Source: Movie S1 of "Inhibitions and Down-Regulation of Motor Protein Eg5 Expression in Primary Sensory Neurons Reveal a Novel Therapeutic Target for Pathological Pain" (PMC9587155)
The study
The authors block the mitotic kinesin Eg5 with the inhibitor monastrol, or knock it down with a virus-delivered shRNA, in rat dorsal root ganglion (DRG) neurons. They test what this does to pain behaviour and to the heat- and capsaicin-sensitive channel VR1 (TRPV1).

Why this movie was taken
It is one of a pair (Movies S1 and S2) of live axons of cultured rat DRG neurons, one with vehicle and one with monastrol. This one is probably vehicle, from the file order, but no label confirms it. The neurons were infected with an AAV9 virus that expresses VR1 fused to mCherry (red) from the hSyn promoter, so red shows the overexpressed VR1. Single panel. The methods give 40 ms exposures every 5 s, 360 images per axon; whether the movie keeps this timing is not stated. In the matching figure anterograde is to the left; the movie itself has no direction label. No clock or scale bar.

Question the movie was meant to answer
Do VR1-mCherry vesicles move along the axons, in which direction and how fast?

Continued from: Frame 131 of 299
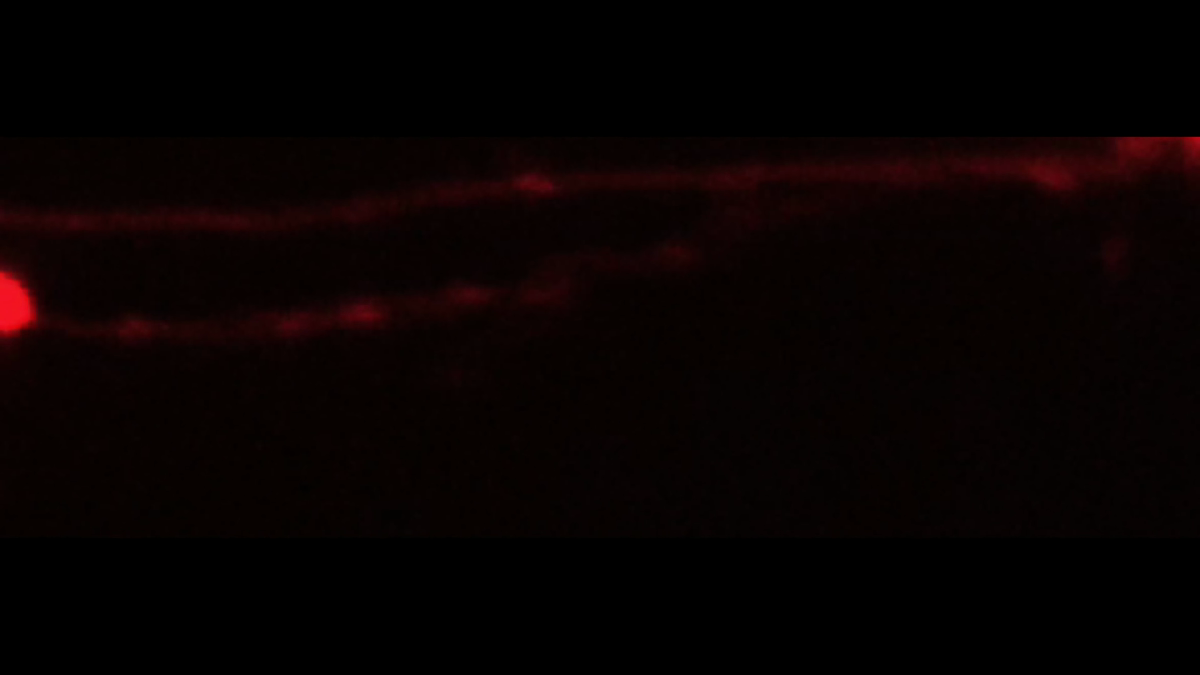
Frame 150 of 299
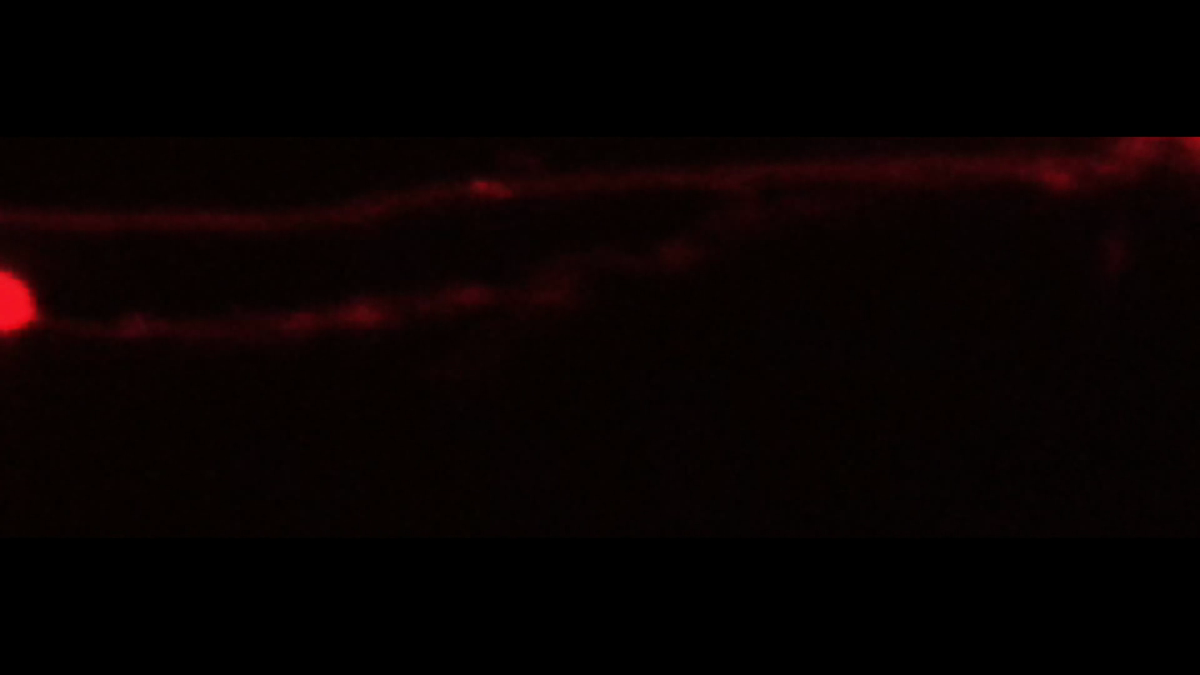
The VR1 cluster in the smoother axon keeps moving outward, but this step is shorter. It holds its place through frame 137, and by frame 150 lies about one cluster length farther from the convergence, compared with nearly one and a half in the previous step. Neither the deposit nearest the convergence nor the beaded axon's brightest patches move with it, so the axon did not slide.

If the same cluster has been followed throughout, this is its sixth consecutive advance without a visible reversal. If the acquisition intervals are equal, its average speed varies, perhaps because of brief pauses, motor exchange or opposing motors that act between images. It now sits at the start of the axon's bend, but one position there cannot show that the bend slows it. Its leading part is brighter than its trailing part, as in one elongated organelle or linked vesicles, and it leaves no distinct deposit behind.

In the beaded axon, the patch between the brightest one and the store has become broader and dimmer, and its peak has shifted toward the brightest patch while the neighbours stay fixed. Some VR1 may be redistributing within that stretch of axon.

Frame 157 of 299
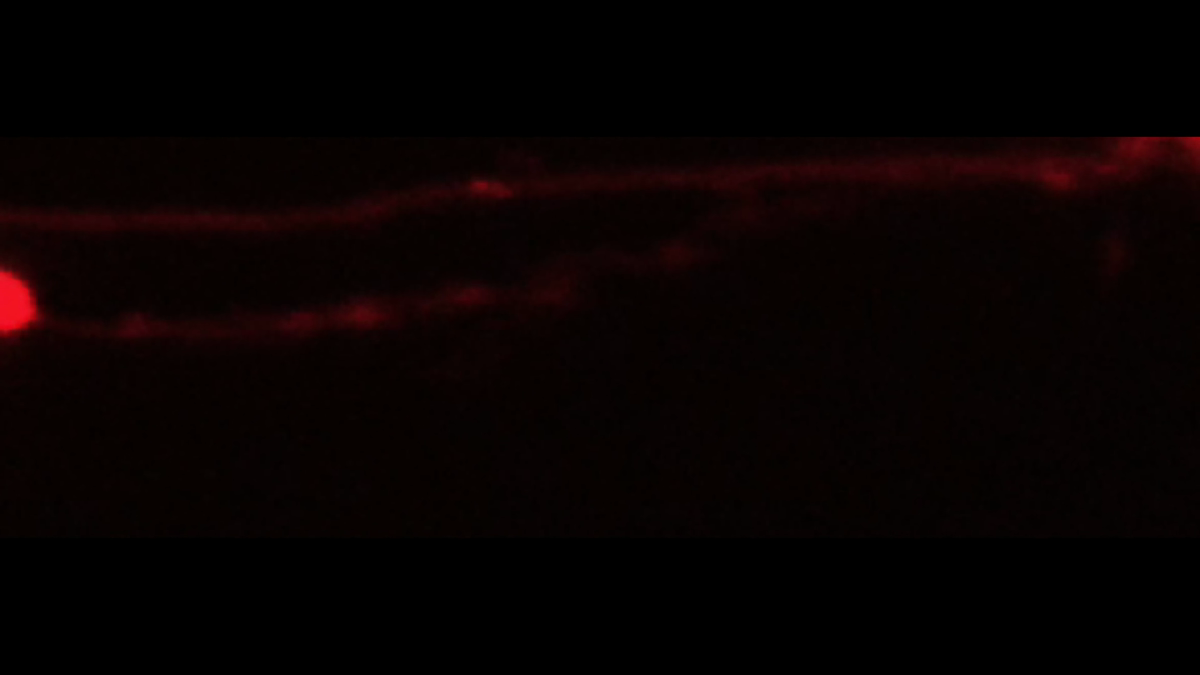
VR1 transport shows no visible progress here. The compact cluster in the smoother axon stays at the bend, the deposit nearest the convergence holds its place, and the beaded axon's patches keep both spacing and shape, including the small one closest to the large store. The faint differences in signal are no larger than flicker between neighbouring frames.

Because even the dim, diffuse VR1 along both axons keeps the same pattern, this is probably another held image. The stillness therefore can't show that the cluster has paused, that its kinesins have let go, or that the bend obstructs it. Only its position at the next image change can test that: another outward step would fit continued kinesin-led transport, while no step would suggest real stalling at the bend.

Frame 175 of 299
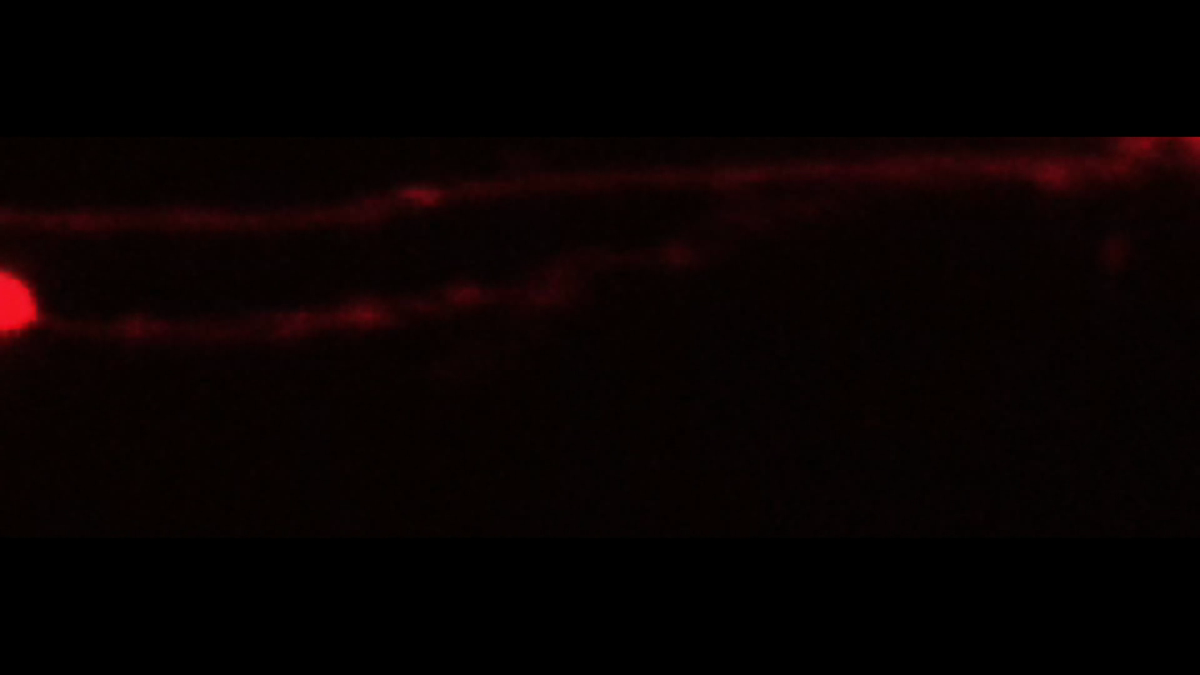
The VR1 cluster did not stall at the bend: it takes another outward step, as continued motor-driven transport predicts. It holds its place through frame 163 and by frame 175 lies nearly one and a half of its own lengths farther from the convergence. If this is the same cluster throughout, it is the seventh consecutive advance without a visible reversal, so one motor type still dominates, kinesin if the figure's orientation applies. The step is longer than the last one, so any slowing on approach to the bend was brief, and the microtubule track there is evidently passable.

The cluster leaves no distinct deposit behind. Its outline changes slightly, perhaps as a flexible organelle or several linked vesicles turn along the curved axon, though a focus change could do the same.

The deposit nearest the convergence stays in place with little change. The beaded axon's main patches also keep their spacing, again supporting a retained VR1 pool alongside the mobile cargo. The one that broadened between the brightest patch and the store is still spread out.

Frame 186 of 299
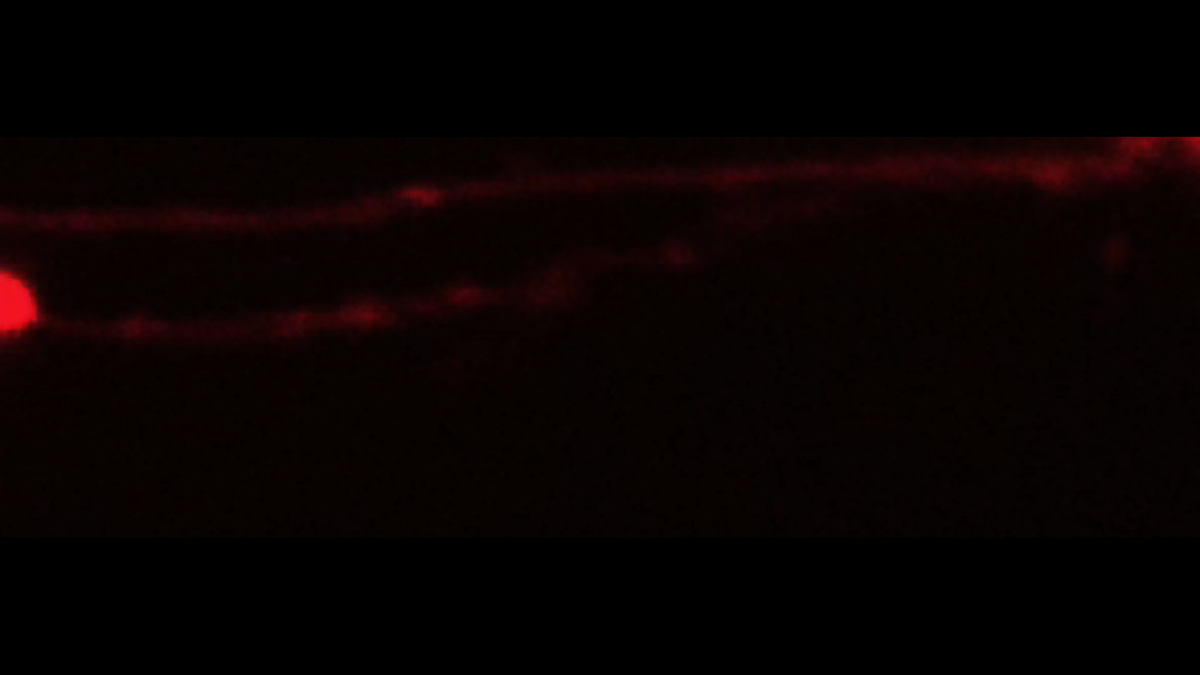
The VR1 cargo makes no visible progress in this interval. The cluster just beyond the smoother axon's bend keeps both its position and its slanted outline, and the deposit near the convergence, the beaded axon's patches and the large store are unchanged apart from flicker. Even the faint VR1 between the deposits keeps its pattern, so this is probably another held image and says nothing about whether kinesins have paused or dynein is resisting.

The holds also limit what the run can tell us. At roughly 25 frames per image, the whole movie would contain only about a dozen distinct images, far fewer than the 360 acquired per axon. It is therefore either a short excerpt or a sparse sample. In an excerpt at 5 s spacing, the cluster's steps would reflect nearly continuous outward transport; in a sparse sample, pauses, reversals or replacement by another vesicle could be hidden between images.

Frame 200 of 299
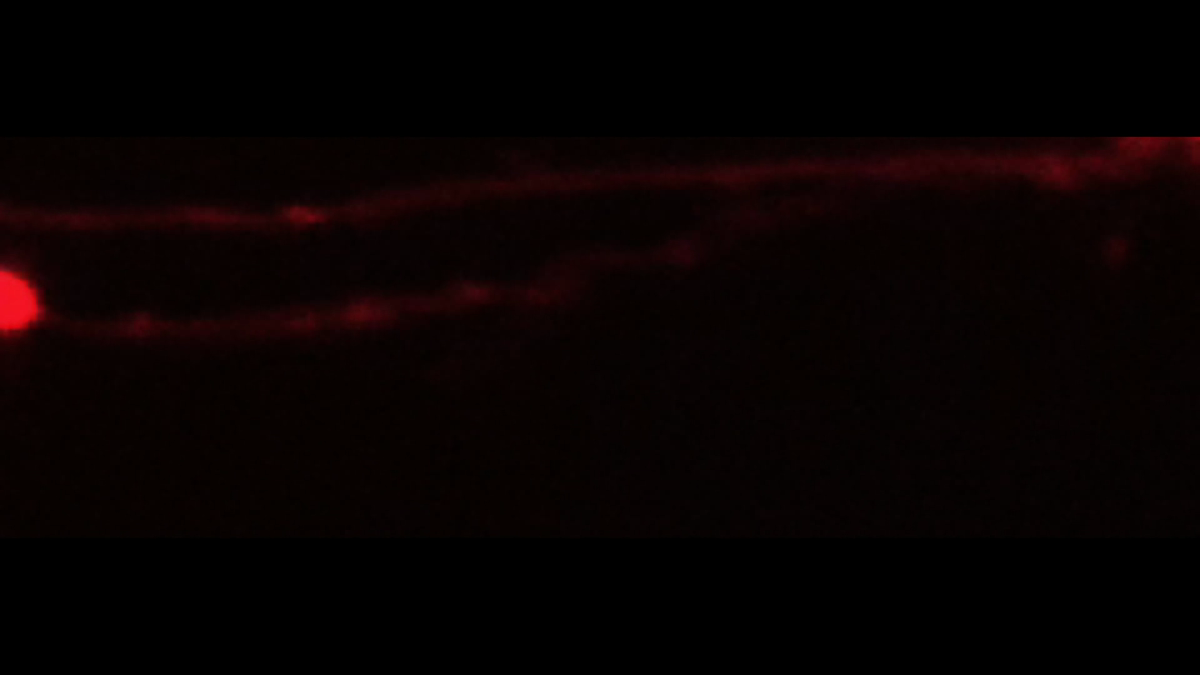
The VR1 cluster has left the bend and taken its longest step so far, about two and a half of its own lengths farther along the smoother axon. It holds its place through frame 191 and has moved by frame 200, its eighth consecutive outward advance if this is the same cluster. Its similar size and total brightness, with nothing left at the old site, support that identity, though replacement between images remains possible.

If the images are equally spaced, the cluster's average speed has risen. Its motors probably paused less or met less resistance on this stretch. A short step into the bend and longer ones out of it hint at local resistance there, but varying pause times would look the same. A fainter, elongated VR1 patch has become distinct a little way ahead of the cluster; it may be slower or docked vesicles.

The beaded axon's main patches keep their order and approximate spacing; some dim or change outline together, more likely through focus than cargo release. VR1 retained there contrasts with the mobile cargo in the neighbouring axon.

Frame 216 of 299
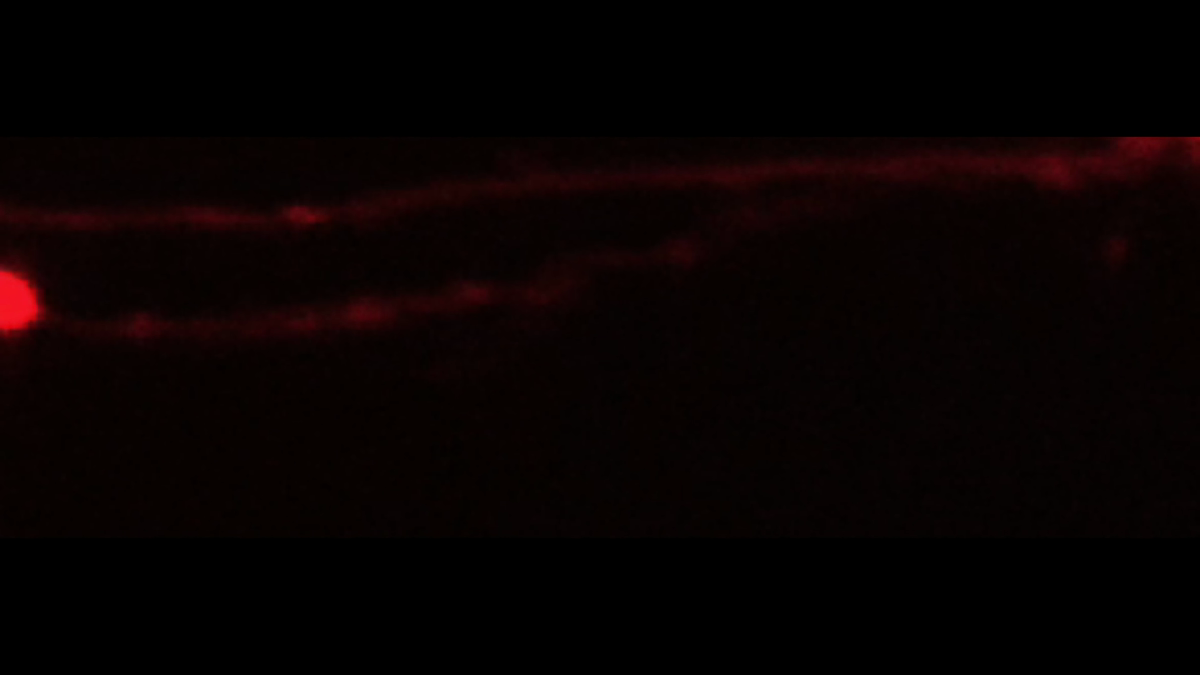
VR1 transport makes no visible progress here. The cluster past the smoother axon's bend stays exactly where its long step left it, the beaded axon's patches keep their shape and spacing, and the large store neither sheds nor takes in visible material. The dim VR1 between deposits also keeps its pattern apart from flicker, so this is most likely another held image, not cargo paused by detached kinesins or opposing dynein.

The store's constancy is weak evidence in any case: its signal is saturated, so it could exchange many VR1 vesicles with the adjoining axon without changing brightness. The small patch beside it is a more sensitive place to look for such exchange, and it has stayed put through earlier image changes, which fits a varicosity or docked cargo. Whether the cluster keeps its faster average pace beyond the bend can only be judged at the next image change.

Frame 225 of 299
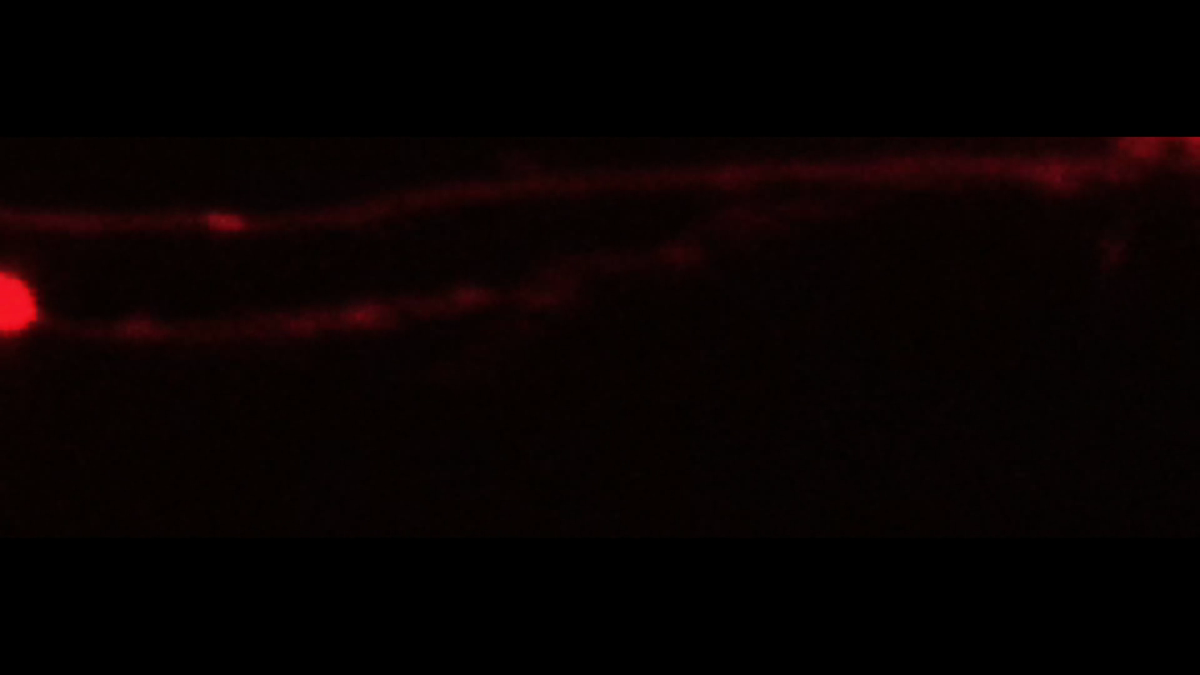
The VR1 cluster keeps moving briskly beyond the bend, though not as far as in the last step. It holds its place through frame 221 and by frame 225 lies rather more than one and a half of its own lengths farther from the convergence, while the beaded axon's main patches keep their order and approximate spacing. If this is one cluster throughout, it is the ninth consecutive outward advance without a visible reversal. Its motors evidently keep regaining the track after any detachment; they are kinesins if the run is anterograde.

The cluster is about a fifth brighter and more compact, and now covers the site of the fainter VR1 patch that had lain ahead of it. The retained deposits change brightness by only a few per cent, so a focus change of the whole field is an unlikely cause. The cluster may have caught up with slower or docked vesicles and overlapped or joined them. But its brightness has varied as much between earlier images, perhaps as it moves in depth within the axon, so a merger is not shown. No distinct deposit remains behind, so the carrier apparently sheds little VR1 on the way.

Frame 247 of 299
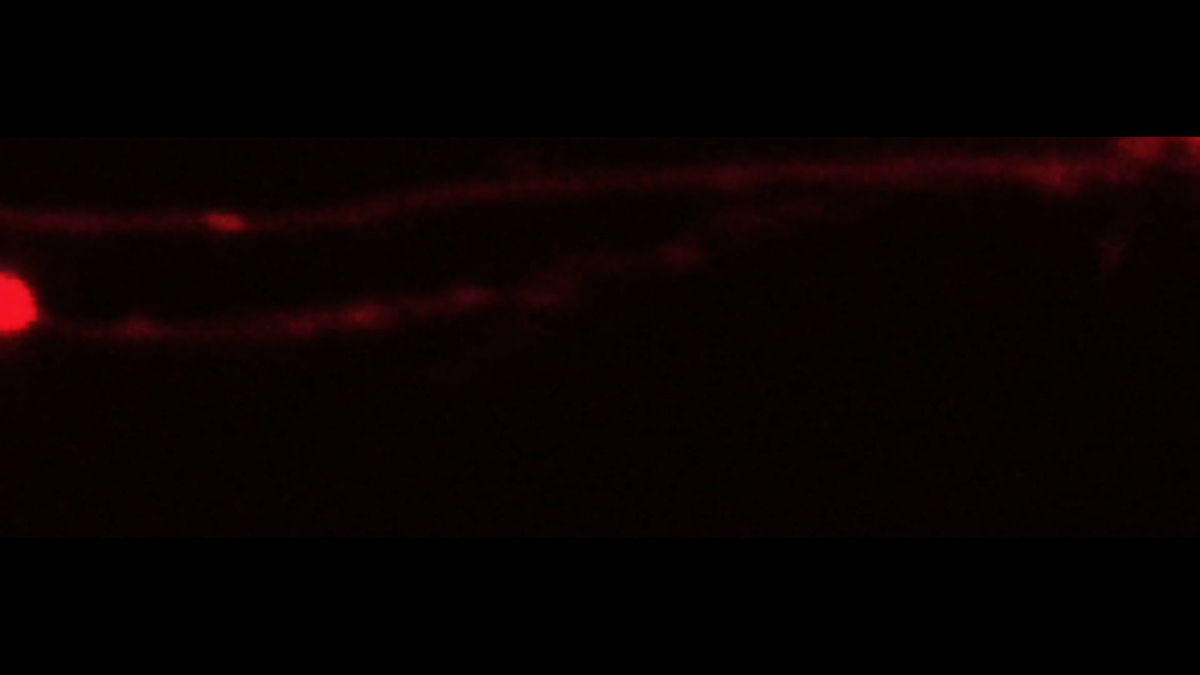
The VR1 cargo makes no visible progress from frame 225 to 247. The compact cluster in the smoother axon, the beaded axon's patches and the large store all keep their positions and outlines, and even the dim VR1 between them repeats the same pattern apart from flicker. This is probably another held image, so it cannot show that the motors have paused or that the cluster has docked where it met the fainter patch.

A faint, elongated stretch of VR1 lies farther along the smoother axon, ahead of the cluster. Faint signal has lain in about the same place since the start of the movie, so it is probably a retained vesicle group or membrane pool, and not the covered patch having moved on. The suggested merger still remains unproven. If the cluster next advances with its present brightness and nothing is left at the old site, that would fit cargo that joined it. If it leaves a dim patch behind, simple overlap with docked VR1 becomes more likely.

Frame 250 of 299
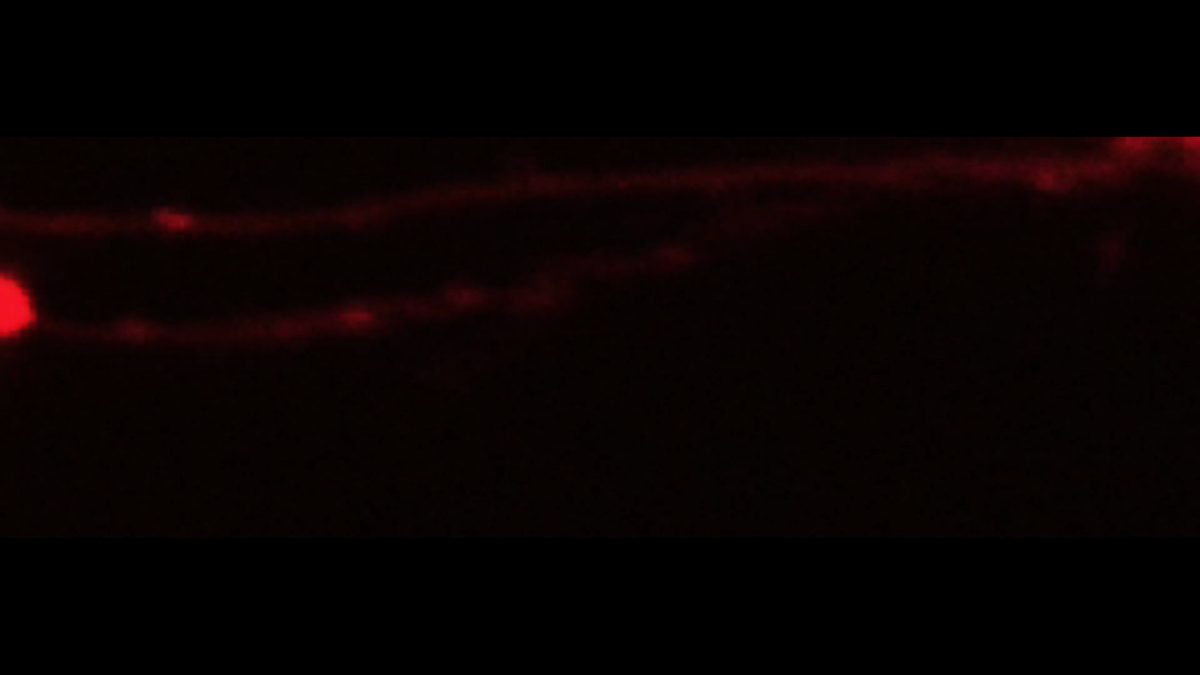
The VR1 cluster advances again, but its pace beyond the bend has dropped. Between frames 247 and 250 it moves outward by about its own length once the field's slight drift is allowed for, compared with rather more than one and a half lengths in the previous step. If this is one cluster throughout, it is the tenth consecutive advance without a visible reversal. The same motor type therefore probably still leads, kinesin if the run is anterograde, with a brief pause, motor loss or opposing motors shortening the run, if the images are equally spaced.

The suggested merger gains some support. No distinct patch remains at the old site, which weakens simple overlap with docked VR1, and the cluster keeps its peak brightness and nearly all its total signal. The covered patch could still have left separately. The cluster also has a dimmer leading end now, which could be loosely linked vesicles stretching along the track, one elongated organelle, or a focus change. The faint VR1 stretch ahead remains roughly in place, so the cluster is closing on it.

The beaded axon's main patches keep their spacing, again consistent with retained VR1.

